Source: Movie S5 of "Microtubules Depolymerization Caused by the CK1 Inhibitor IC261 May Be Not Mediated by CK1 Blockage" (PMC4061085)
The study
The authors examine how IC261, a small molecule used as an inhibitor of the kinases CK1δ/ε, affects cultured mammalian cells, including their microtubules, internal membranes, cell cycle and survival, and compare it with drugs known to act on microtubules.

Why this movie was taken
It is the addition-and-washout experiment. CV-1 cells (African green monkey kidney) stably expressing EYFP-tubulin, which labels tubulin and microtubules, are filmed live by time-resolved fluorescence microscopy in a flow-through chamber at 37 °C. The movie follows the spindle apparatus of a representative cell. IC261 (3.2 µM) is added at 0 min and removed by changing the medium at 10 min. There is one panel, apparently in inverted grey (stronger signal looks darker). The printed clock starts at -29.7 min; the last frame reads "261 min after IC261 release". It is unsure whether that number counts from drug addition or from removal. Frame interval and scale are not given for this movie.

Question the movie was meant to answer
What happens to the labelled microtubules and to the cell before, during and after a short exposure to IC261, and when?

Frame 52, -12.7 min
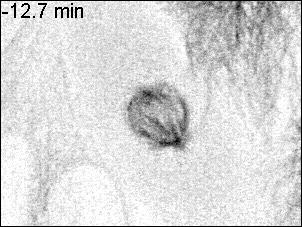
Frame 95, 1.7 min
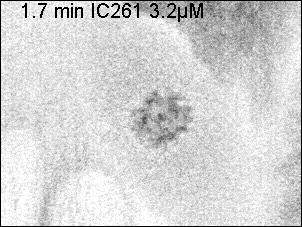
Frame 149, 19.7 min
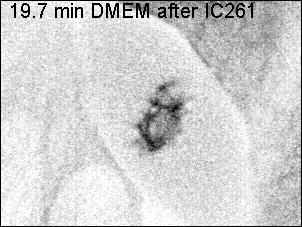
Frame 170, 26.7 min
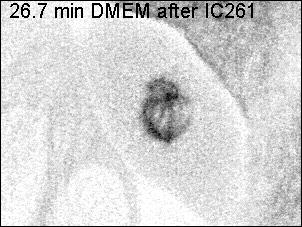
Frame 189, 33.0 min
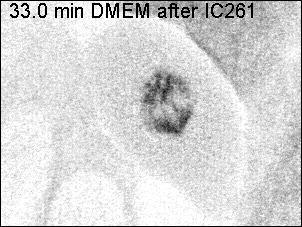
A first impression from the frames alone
A drug-resistant set of short microtubule remnants survives IC261 and appears to seed several foci of regrowth. Seen: most spindle EYFP-tubulin is lost within minutes. A scatter of short fragments remains through the exposure, in the area of the former disc of tufts. After washout, polymer returns as several coarse clumps enclosing small pale holes, not as two clean asters. Known: kinetochore fibres turn over more slowly than other spindle microtubules, and kinetochores or chromatin can nucleate after washout of other drugs. Inference: the remnants may be kinetochore-fibre stubs, seen nearly end-on because the spindle had probably tilted. They would keep a memory of the old spindle and bias regrowth away from the centrosomes, which could cause the later disorder. The background does not mention such a remnant.

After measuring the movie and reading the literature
Spindle scraps outlast a drug; seeding unproven
In one filmed cell (1 of 1 with washout) a few faint tubulin scraps outlast a microtubule-dissolving drug and the spindle then regrows from several spots rather than two, but a test that separates new growth from the scraps already there does not show that growth starts on the scraps.

What the claim needs comes first. Seeding requires that new polymer appears on surviving fragments, in more than one washout cell, with kinetochores and centrosomes labelled. Only one washout cell exists and there are no labels. The one test that could be run came out against the claim. When the image just before regrowth is subtracted, leaving only new polymer, the remnant map fits it no better than rotated or mirrored maps in 18 of 18 comparisons. The test can detect a real match between early and later regrowth, but movement of the remnants pushes it downward, so it withholds support rather than disproving seeding. The positive results I found first, a map correlation of 0.39 against a null maximum of 0.35 and nearest-spot distances with p below 0.05 in 6 of 12 window pairs, are confounded: the fragments are still there when regrowth begins.

The plain observation does hold. IC261 cuts spindle signal to about a third by 2 min and about 4% by 6-11 min. Six to twelve reproducible spots remain, where control cytoplasm shows 0-1. They fade slowly and are not truly resistant. Polymer returns about 2 min after the printed washout as a top focus, a middle band and a lower-left focus, which then fuse around pale gaps. Neighbouring cells do not sharpen then, so refocusing is unlikely.

Similar remnants occur in 4 of 4 lower-dose mitotic cells of Movie S3, with nocodazole as well as IC261, and are largely absent at 50 µM IC261 in S4. This is how a partial dose of a tubulin drug would be expected to act. Long-lived kinetochore microtubules are the likely source, but that identity is inferred.

Several growth sites do not require visible remnants. One S3 cell that entered mitosis in drug, without a previous spindle, forms several foci besides its two pole spots, and one S4 cell cleared by 50 µM IC261 forms several after taxol. In S5 at least one focus becomes a pole. A two-ended spindle returns before the late disorder, so the proposed link to that disorder is not supported.

The paper prints both stages in Figure 5A without discussing remnants. Remnants and multifocal regrowth are known from Drosophila, and chromosomal regrowth after washout from mammalian cells. This is an ordinary new case: remnants and multifocal recovery seen, cause untested.

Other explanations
1. Remnants physically seed regrowth (about 10%). For: frame-126 foci are nearer remnants than rotated maps predict in some windows. Against: incremental test finds no match in 18 of 18 comparisons (biased downward by motion); multifocal growth without visible remnants.
2. Regrowth is essentially from the two centrosomes, the rest minor (about 15%). For: pole spots persist at 3.2 µM in S3; the lower-left focus traces to the lower pole of the rebuilt spindle, and top and middle foci merge towards the upper pole. Against: at least three separated strong foci at 12-13 min; no centrosome label.
3. Noise, refocus, drift or display scaling produced the spots (about 3%). Against: reproducible spots, near-empty control cytoplasm, no jump in neighbour sharpness.
4. Remnants cause the later disorder (about 2%). Against: a two-ended spindle is restored first, by about 39-50 min.

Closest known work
Nearest: PMC9323100 (opened), Drosophila S2 cells after colcemid or cold. Same: occasional k-fibre/spindle remnants and weak irregular tubulin formations, some near kinetochores, then multifocal kinetochore regrowth that coalesces. Different: mostly fixed, remnants rare, other drug and species. 
PMC6635507 (opened): LLC-PK1 nocodazole washout gives centrosomal and chromosomal microtubules that are re-incorporated into the spindle; overnight drug plus ice.
PMC8657032 (opened): U2OS; slow and fast microtubule classes, both lengthened by 100 nM nocodazole; no washout mapping in passages read.
PMC7916759 (only abstract seen): IC261-tubulin structure, so behaviour like other tubulin drugs is expected.
PMC4061085: source, opened.
Left as new: only a live example, in one IC261-treated CV-1 cell, of remnants followed by multifocal regrowth; no new mechanism. Older nocodazole-release and k-fibre work is a lead from memory, not found by the searches.

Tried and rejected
Headline of my first draft, that regrowth starts on the remnants: withdrawn, because the map match did not survive subtraction of the remnants already present. Chain from the earlier remnant pattern to regrowth: weak (frames 98-101 against 126 r = 0.14; 110-113 r = 0.24; 118-121 r = 0.32; 122-124 r = 0.50), so memory of the original spindle is not shown. Noise, drift and refocus: rejected. Repeated frames: none. One-to-one fate of top and middle foci: tracks merge both forwards and before 6 min, so failed. Later disorder caused by remnants: rejected. Not possible here: marker co-localisation, EB comets, other washout cells.

